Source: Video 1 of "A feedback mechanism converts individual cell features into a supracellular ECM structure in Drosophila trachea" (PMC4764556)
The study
The authors ask how tracheal cells of the Drosophila embryo and the chitin-rich extracellular matrix lining the inside (apical side) of their tubes relate to each other. They compare F-actin and chitin in wild-type embryos and in mutants, mostly in the main tracheal branch, the dorsal trunk.

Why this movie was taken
It is the wild-type reference for a matching movie of a Blimp-1 mutant. A living, otherwise normal embryo carries btl::MoeGFP, a GFP-tagged moesin construct expressed in tracheal cells and used to show F-actin. The view is lateral. There is one panel, in greyscale that appears inverted, so darker should mean more signal. The large tube crossing the field is probably the dorsal trunk, though the caption does not name it. According to the methods, confocal Z stacks were taken every 5 min for 2–3 h in embryos between stages 14 and 17; the file has 30 frames. No clock or scale bar is visible, and the exact starting stage is not given.

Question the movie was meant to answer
How is F-actin distributed in the tracheal cells of a wild-type embryo, and does this change over time?

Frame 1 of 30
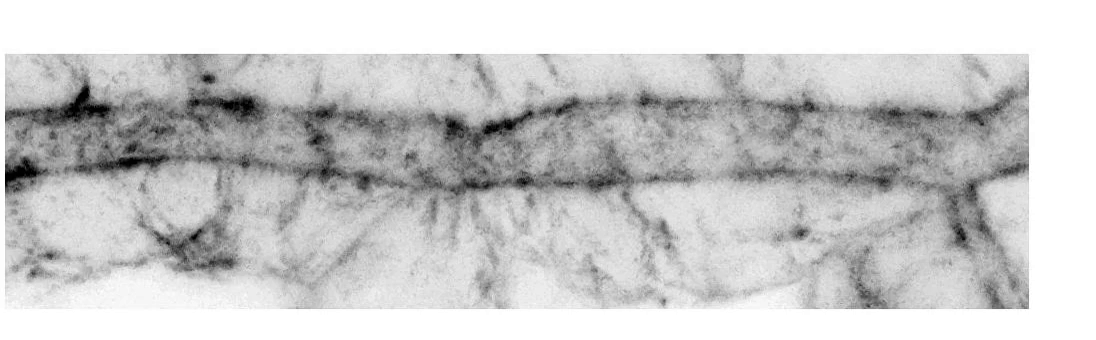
The trachea is the embryo's air-supply network, and its main tube, probably the dorsal trunk here, is a single-layered epithelium rolled around a lumen. Each cell's apical face points inward and secretes the chitin-rich matrix that first fills and shapes the lumen, then lines it as cuticle. MoeGFP binds F-actin, so it reports the cortical actin beneath the membranes, including the apical cortex that sits directly against that matrix. In other work on Drosophila tracheae, late-stage apical actin forms bundles running around the tube, matching the taenidia, the cuticle folds that keep the airway open. This movie asks whether and when normal cells reach such an order, as the reference for the Blimp-1 mutant.

At this point the tube is already continuous, with finer branches leaving it on both sides. Actin is strongest along its two margins, where the wall is seen edge-on and signal adds up, and in dense patches, some where branches join. Between the margins the wall facing us carries a mottled mesh of short patches, with a few ill-defined cross-bands that could be cell borders or fusion sites. I see no regular series of rings, so the apical actin has probably not yet been organised around the circumference, although fine bundles could be below resolution.

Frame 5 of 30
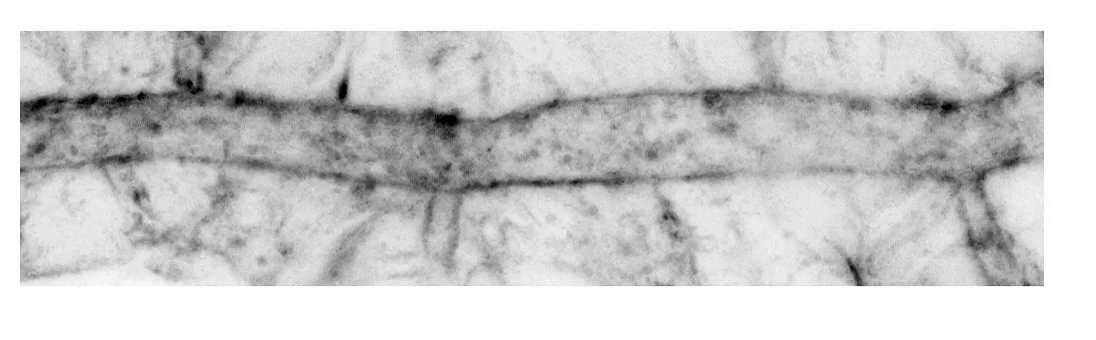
Over these four intervals, about 20 min if each frame is one 5-min time point, the tracheal trunk widens while its cells keep remodelling cortical actin. Calibre rises by roughly a tenth right of the notch and a fifth left of it, although the left margins are blurred at first, so the second figure is less certain. In other work, stage-15 cells secrete matrix and liquid that expand the lumen (PMC10808230), and dilation of that kind probably drives this. The bends and the shallow notch midway persist.

On the facing wall the MoeGFP mesh is rearranged at each step, and a dense spot fills the left end only briefly. This fits actin turning over within minutes, although focus shifts would add to it. Some accumulations last longer: the upper margin at the notch and the margin beside the upper-left branch stay dense. That branch's base lies at the field edge in frames 3 and 4 and is dense when it returns at frame 5.

An actin-rich cross-band at the notch is present throughout, and a weaker one about midway to the upper-right branch appears from frame 2, so both probably mark cell borders or fusion sites. I still see no circumferential rings. The side branches whose two walls now show clearly probably just moved into focus.

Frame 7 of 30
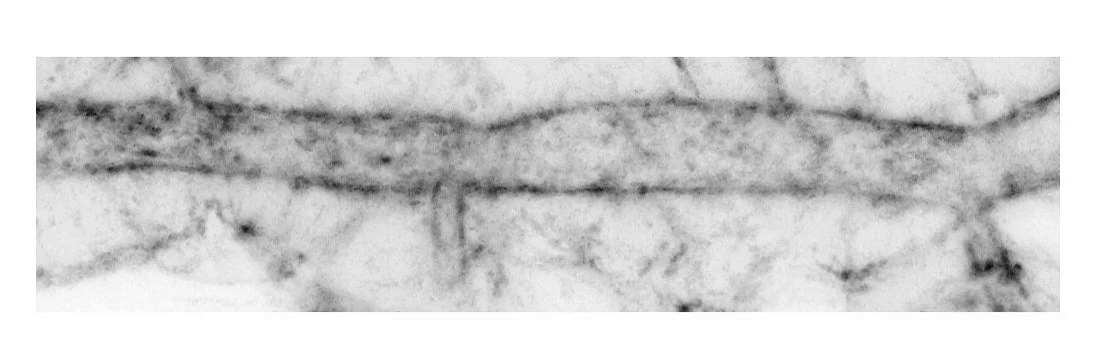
The tracheal cells are still redistributing cortical actin within minutes, and no circumferential order has emerged. Toward the left end of the trunk, MoeGFP was concentrated in clumps along the upper margin; now much of it lies as small patches on the facing wall. Local assembly and disassembly could do this, but so could a slight roll or refocusing of the tube, which the loss of the nearby lower branch from view makes plausible. The dense patch on the upper margin at the notch fades over the same two intervals, and the base of the upper-left branch, dense at frames 5 and 6, weakens.

A short oblique streak right of the notch is sharp at frame 6 only. It lies, however, in the weaker cross-band already seen about midway to the upper-right branch, and a faint band remains there at frame 7. It is therefore more likely actin gathering at a fixed structure, perhaps a cell border, than a random accumulation. The broader cross-band at the notch also persists, though weaker.

The trunk's calibre and notch barely change over these two intervals, so tube shape does not depend on any one patch lasting. I still see no repeated circumferential bundles.

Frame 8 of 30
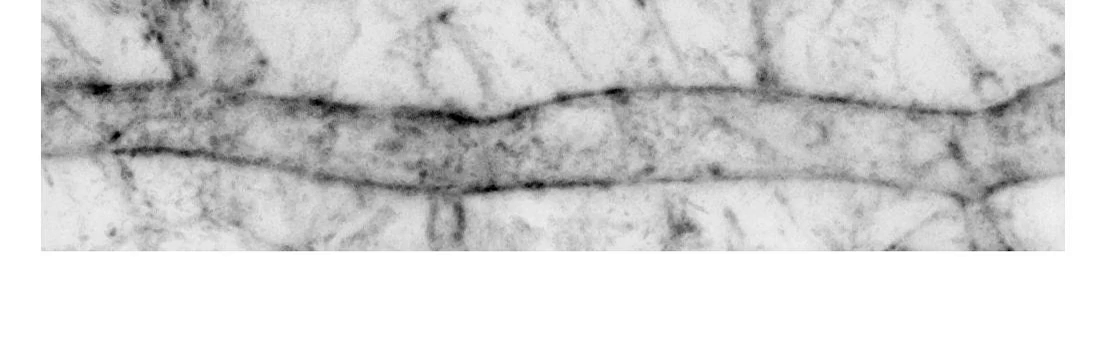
The embryo probably moved during this interval, since the field has jumped relative to the trunk and the optical section through it has changed, while the tracheal tube itself is largely unaltered. The trunk keeps its notch, its bends and about the same calibre, as expected if wall and luminal matrix move as one unit. Its upper margin is now denser and sharper, while the facing wall is paler only toward the left end, and a broad branch stands out on the upper left. These joint changes fit a shifted focal range better than a sudden loss of cortical actin. The dense actin in the lower-right branch now lies at or beyond the field edge, so its fate is unknown.

A short, dense MoeGFP streak crosses part of the trunk wall above that branch. It could be a cell border, a fusion site or a passing accumulation; persistence would help decide. The actin-rich cross-bands at the notch and midway to the upper-right branch are both still there. I see no regular circumferential bundles.

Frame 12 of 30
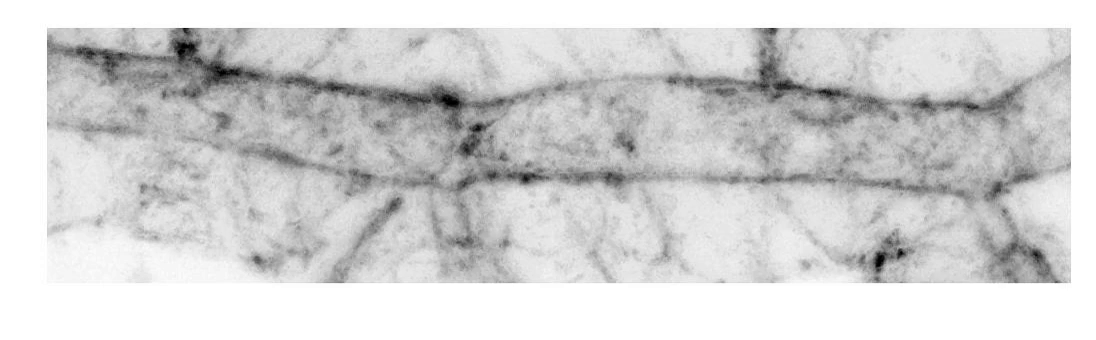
The tracheal trunk widens and begins to tilt while its cells keep actin in an irregular mesh. Calibre rises by about 13% on both sides of the notch over these four intervals. A round tube does not widen by rotating, so this is probably real dilation, as expected while matrix and liquid are secreted into the lumen. From frame 9 onward the trunk left of the notch also tilts gradually, by a few degrees. Because the slope builds over several frames, this is probably real movement, either embryo motion or lengthening of the tube within confined space; these frames cannot separate the two.

Dense MoeGFP spots appear on the facing wall at the notch in frames 9 and 11, and by frame 12 form an oblique streak across much of the tube. They fall within the actin-rich cross-band that has been there since the start, which supports a fixed structure, perhaps a cell border or fusion site, that gains and loses actin or drifts through focus. The weaker band midway to the upper-right branch also persists. The streak seen above the lower-right branch at frame 8 did not, so it was probably transient or focal. The upper-left branch base stays actin-rich. I still see no regular circumferential bundles.

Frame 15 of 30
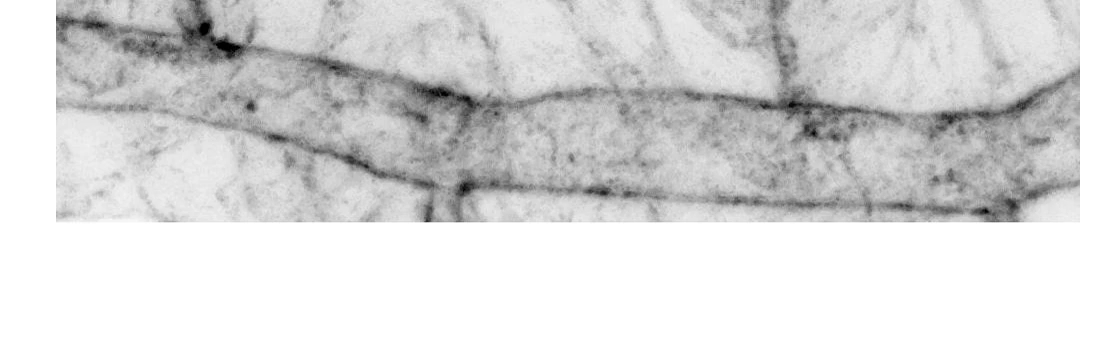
The tracheal trunk keeps dilating and tilting while its cells leave their actin in an irregular mesh. Calibre rises by another 6–10% over these three intervals, and the left portion tilts further at each step, continuing the trend from frame 9. The spacing between the upper branches hardly changes, so lengthening across these steps is not supported: the tube is growing in width more than in length. Embryo movement or rotation may explain the tilt.

The dense oblique MoeGFP streak at the notch is gone by frame 13, but the diffuse cross-band beneath it remains, and by frame 15 a line again crosses part of the wall there, level with the lower branch. So actin there rises and falls at what is probably a fixed cell border or fusion site. The bases of the two upper branches behave similarly: dense actin repeatedly returns at or beside the junction, perhaps because cells there are sharply curved. The lower branches show paired walls around a paler centre, as expected of open tubes, probably through a better focal plane. A thin line crosses part of the right trunk at frame 15, but I still see no repeated circumferential bundles.

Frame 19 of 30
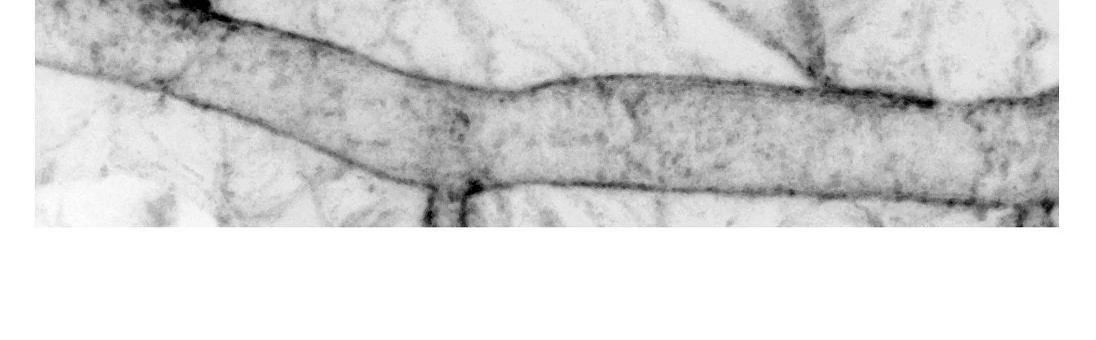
The tracheal trunk now lengthens as well as widens. The distance between the two upper branch bases rises by roughly 6–7% over these four intervals, mostly in small steps, and the lower branches, where both are visible, also end up further apart. Calibre meanwhile grows by about 13% left of the notch and 6% right of it. Embryo rotation could alter the projected spacing but not the width of a round tube. In other work, the dorsal trunk elongates through apical membrane growth restrained by luminal matrix.

The facing wall loses many coarse MoeGFP clumps and carries a finer speckle, probably reflecting smaller cortical actin assemblies or a shifted focal plane. At the same time the margins, where the apical cortex is seen edge-on, begin to darken right of the notch. This is strongest beside the upper-right branch, where actin gathers in longitudinal streaks, the wrong direction for taenidial bundles. A pale zone just beyond stays actin-poor and by frame 19 meets a denser cross-band, possibly a cell border, beside the lower-right branch. The cross-bands at the notch and midway to the upper-right branch persist too. I still see no repeated rings.

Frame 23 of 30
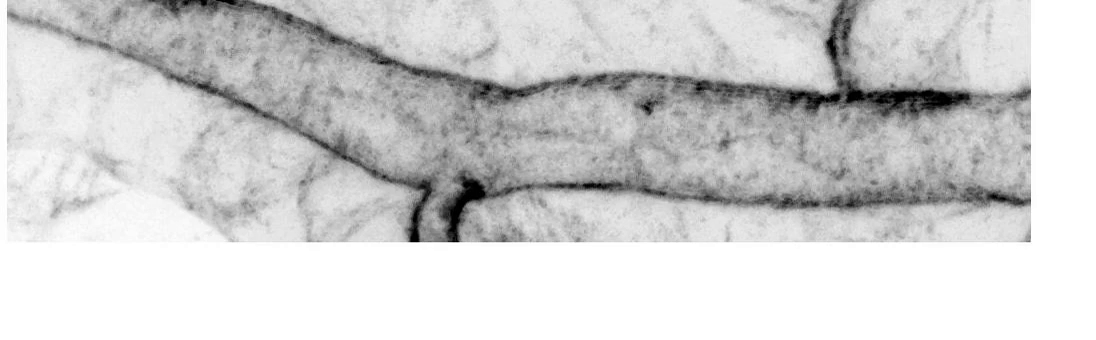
The tracheal cells are now accumulating F-actin at the apical cortex along the whole trunk, which in this edge-on view shows as margins that darken step by step. The rise is seen on both sides of the notch and on both margins, while the tissue outside the tube does not darken, so a change of display alone is unlikely; it could still partly reflect more MoeGFP reporter. It is densest beside the upper-right branch, where from frame 21 MoeGFP spreads onto the adjoining wall and by frame 23 forms a thick, longitudinally streaked band. Its sharp outer end meets the same thin, actin-poor margin as before, so it may stop at a cell border.

The corner of the lower branch stays actin-rich while that branch bends, consistent with actin supporting a curved junction. The upper-right branch moves about 5% further from that corner and calibre rises by 4–6%, so slow growth continues; the upper-left branch now lies at the field edge and cannot be used.

The far cross-band breaks into patches near the field edge, but those at the notch and midway along remain. Elsewhere the facing wall is finely speckled, with faint longitudinal lines near the notch, and I see no repeated circumferential bundles.

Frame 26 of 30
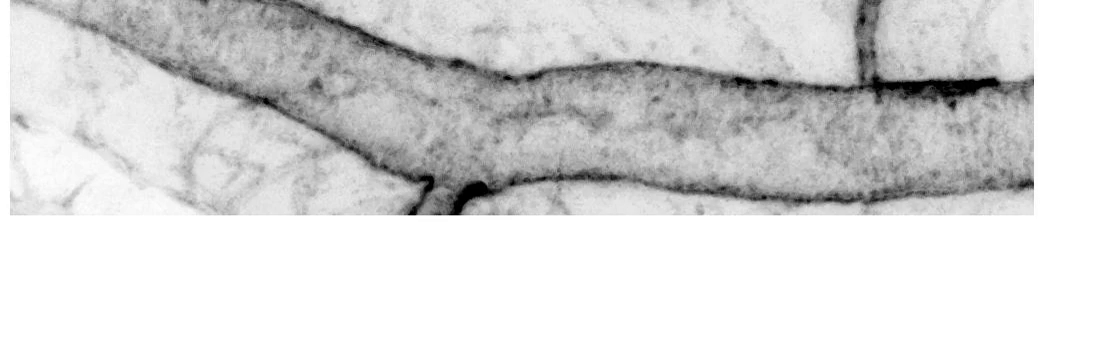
The tracheal cells now show the first hint of circumferential actin order. At frame 24, fine, closely spaced cross-striations of MoeGFP appear faintly on the facing wall at the right end of the trunk. They reach back toward the upper-right branch by frame 25 and are more distinct at frame 26. Their direction fits apical actin bundles running around the tube, but they lie near the resolution limit, and the left portion and the wall near the notch still look speckled or carry longitudinal lines, so this order is partial or only partly in focus.

The two long-lived cross-bands, at the notch and midway to the upper-right branch, fade over the same frames and by frame 26 barely stand out from the wall. The cells may be redistributing border actin into the general cortex, or the speckle and striations may simply mask it.

Beside the upper-right branch, the streaked band condenses into a compact bar without clearly lengthening. A faint haze outside the wall ends level with it in frames 24 and 25, supporting a cell border and perhaps one strongly labelled cell. That branch moves about 4% further from the lower-branch corner at similar calibre, consistent with slow elongation, though rotation could contribute.

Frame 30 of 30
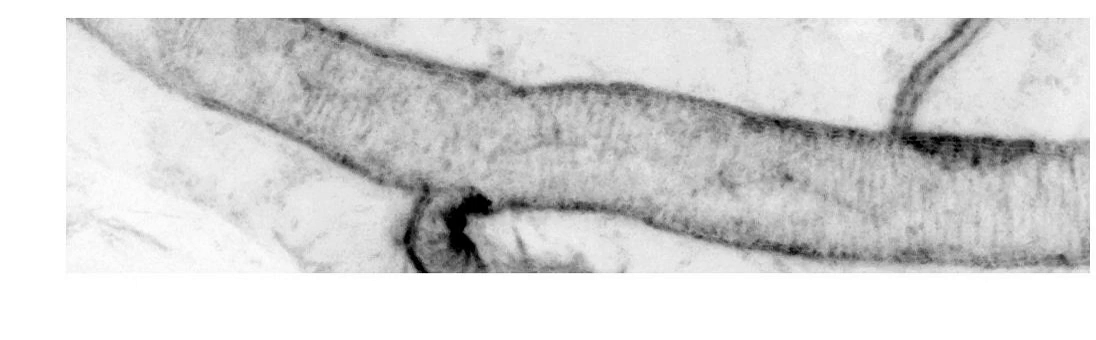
The tracheal cells now organise their apical F-actin into regular bundles running around the tube, the order this movie was meant to test for. At frame 27 MoeGFP cross-striations are clearest at the right end, with short ones beside the upper margin near the notch; by frame 29 they also show on the left portion, and at frame 30 they run along much of the trunk. They cover long stretches of wall, as expected if neighbouring cells align their actin, and their direction matches taenidia, though chitin is not labelled here. In other work, such cables arise by circumferentially biased fusion of small actin clusters while the tube dilates (PMC10808230); these frames, minutes apart, cannot show that step. The change from mesh to repeated bundles supports real reorganisation, but the embryo shifted before frame 30 and better focus may exaggerate the last step. The former cross-bands no longer stand out.

The shift also opens the bar beside the upper-right branch into a finely lined wedge, so it was probably a strongly labelled stretch of wall seen edge-on, which weakens the case for local build-up as the sole cause. Calibre still grows, by about 12% left of the notch, and most of that comes before the shift, so dilation continues as the bundles form.

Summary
The trachea carries air through epithelial tubes whose cells face the lumen with an actin-rich apical cortex, lying against the chitin matrix they secrete. MoeGFP reports that cortical F-actin. If frames are 5 min apart, the movie spans about 145 min. Throughout, the trunk dilates: its calibre rises by about two-thirds right of the notch and roughly doubles left of it. It also lengthens, mainly after frame 14, with the lower branches about 13% further apart at frame 20 than at frame 5. Rotation may add to the spacing and to the tilt left of the notch, but does not widen a round tube. For the first 110 min or so (frames 1–23) the facing wall kept an irregular mesh that changed between frames, crossed by two lasting actin-rich bands, at the notch and midway to the upper-right branch, probably cell borders or fusion sites. From about frame 18 actin built up along the margins of the whole trunk. From frame 24 (about 115 min) fine cross-striations appeared at the right end while the cross-bands faded, and by frame 30 they ran along much of the trunk. In other work, circumferential actin cables form during luminal expansion, and mutations that disturb them often disturb the taenidia (PMC10808230); chitin was not imaged here.

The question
The movie answers the question in good part. In this wild-type embryo, F-actin lies along the tube margins, where the wall is seen edge-on, at branch junctions, in a few cross-bands, and as a mesh over the facing wall. It changes with time: mottled and unordered in frames 1–15, more finely speckled around frame 19, accumulating at the apical cortex from about frame 18, then arranged in closely spaced circumferential bundles, first hinted at in frames 24–26 and clearest at frame 30. Late ordering is well supported, and it is absent at the end of the matching Blimp-1 mutant movie, although that trunk dilates too. The exact onset is uncertain, because the striations are near the resolution limit and focus shifts, notably at frames 8 and 30. One embryo of unknown starting stage, without a chitin label, cannot show what causes the order or how it relates to taenidia.

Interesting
1. Bundles become visible first at the right end, then over the rest of the trunk in frames 27–30. Ordering might spread along the trunk or follow local cell maturity. Confidence is low, since focus could mimic it. Test: flatten each Z stack into a wall map and time bundle onset cell by cell.

2. The cross-bands at the notch and midway along last from the first frames to about frame 24, then fade just as the bundles appear. I am fairly sure they are fixed structures, because they keep their place relative to the lower branch; whether their actin feeds the bundles is a guess. In the Blimp-1 mutant the trunk constricts at a comparable place between the upper branches, so the notch may be a fusion site. Test: label junctions and fusion cells alongside F-actin.

3. One stretch of wall beside the upper-right branch is unusually MoeGFP-rich and sharply bounded, a bar in frame 26 and a finely lined wedge in frame 30. It may be one cell with high reporter expression or a different actin state. I am fairly sure it is distinct, unsure why. Test: label junctions and compare MoeGFP with phalloidin.

